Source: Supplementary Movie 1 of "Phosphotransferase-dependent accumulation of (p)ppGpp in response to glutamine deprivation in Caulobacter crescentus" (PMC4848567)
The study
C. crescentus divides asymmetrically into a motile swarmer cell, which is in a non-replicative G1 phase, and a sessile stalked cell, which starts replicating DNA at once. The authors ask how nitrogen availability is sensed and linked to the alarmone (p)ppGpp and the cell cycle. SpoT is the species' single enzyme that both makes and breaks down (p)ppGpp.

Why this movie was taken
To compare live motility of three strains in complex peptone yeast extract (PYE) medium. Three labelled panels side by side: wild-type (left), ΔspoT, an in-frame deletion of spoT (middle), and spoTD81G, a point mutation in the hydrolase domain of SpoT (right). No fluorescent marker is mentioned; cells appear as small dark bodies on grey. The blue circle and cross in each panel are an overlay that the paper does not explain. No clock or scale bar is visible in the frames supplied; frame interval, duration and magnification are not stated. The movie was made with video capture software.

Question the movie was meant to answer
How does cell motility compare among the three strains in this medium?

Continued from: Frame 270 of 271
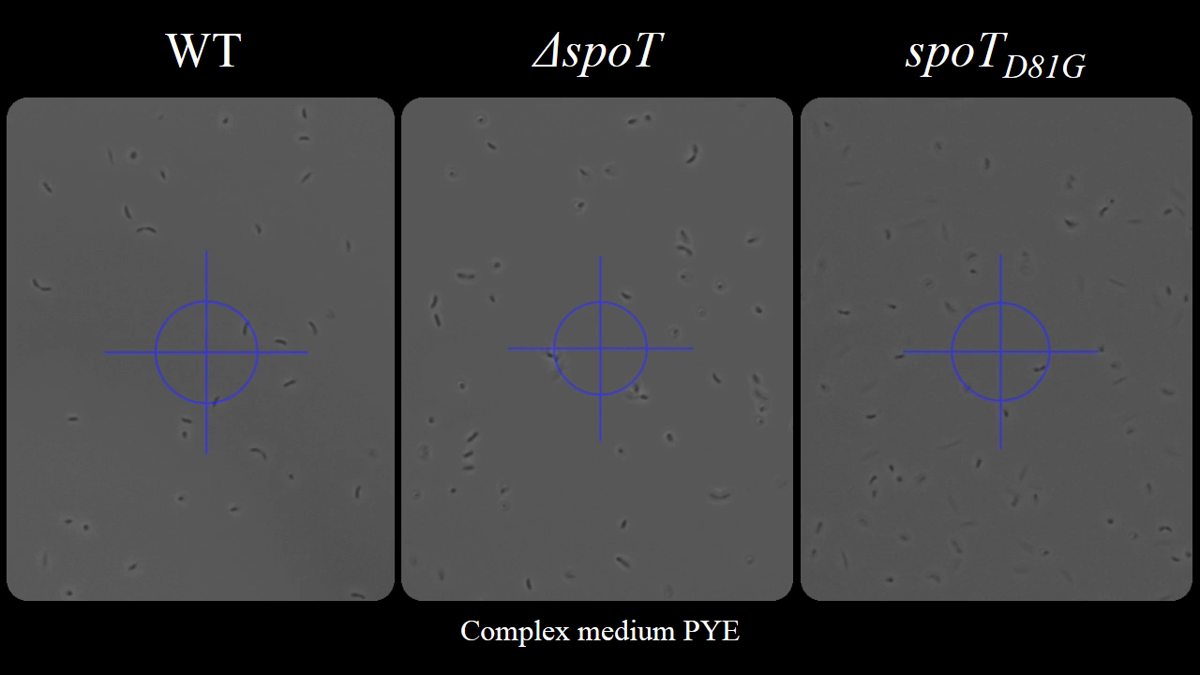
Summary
Caulobacter alternates between a flagellated swarmer held in G1 and a stalked, replicating cell, so the share of swimmers roughly reports time in flagellated stages. In other work, (p)ppGpp prolongs the swarmer stage, and loss of spoT lowers the G1 fraction in PYE [PMC11474046]. No clock is given, so times are frame numbers.

Wild-type cells form three groups: small cells fixed to the glass, crescents drifting together with liquid, and a few independent swimmers. One swimmer stops above the circle near frame 66, holds its place for about 75 frames and swims off near frame 145. A pivoting cell stays at one spot until about frame 140, then drifts away. ΔspoT cells mostly hold place or drift, with occasional swimmers; one is followed from frame 1 to the far edge near frame 104. spoTD81G has stuck and drifting cells too, but faint swimmers cross its field constantly.

The clips loop separately: ΔspoT restarts at frame 211, spoTD81G at 214 and wild type at 270. Later mutant movement is replay. No division was seen.

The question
Yes, for how many cells move independently in these fields. Over the first 205 frames, about ten spoTD81G cells move independently at any moment, against about four in wild type and one in ΔspoT, although the ΔspoT field holds no fewer cells than wild type. spoTD81G is the most motile strain and ΔspoT the least, but ΔspoT swimmers show that its motors work.

The counts are approximate, because faint cells are easily missed and there is one field per strain. Speeds cannot be compared, since playback rates may differ. The order fits a (p)ppGpp-prolonged G1 in spoTD81G and a shortened one in ΔspoT, but neither is measured, and altered surface attachment or imaging depth could also contribute.

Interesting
A long wild-type crescent repeatedly flipped its curve along a weaving path, then swam against the drift (frames 78 to about 196). Its body probably rolls against flagellar rotation. Its size suggests a flagellated predivisional cell rather than a newborn swarmer, with low confidence. Fast imaging of labelled flagella, with a paralysed-motor mutant as control, would test both.

A wild-type swimmer landed, held against the drift and left again, and another paused near frame 243 before swimming on. In other work, Tad pili give transient attachment before the holdfast makes it permanent [PMC6581867]. Confidence is high for the landing and release, low for the cause. Pilus and holdfast mutants would separate pilus contact from weak holdfast or nonspecific sticking.

The pivoting cell inched against the drift before it came loose. A flexible holdfast tether, pilus retraction or motor-driven swinging could each do this. Labelled pili and a holdfast-binding lectin would tell them apart, and comparing attached fractions across the three strains would show whether adhesion biases the motility comparison.

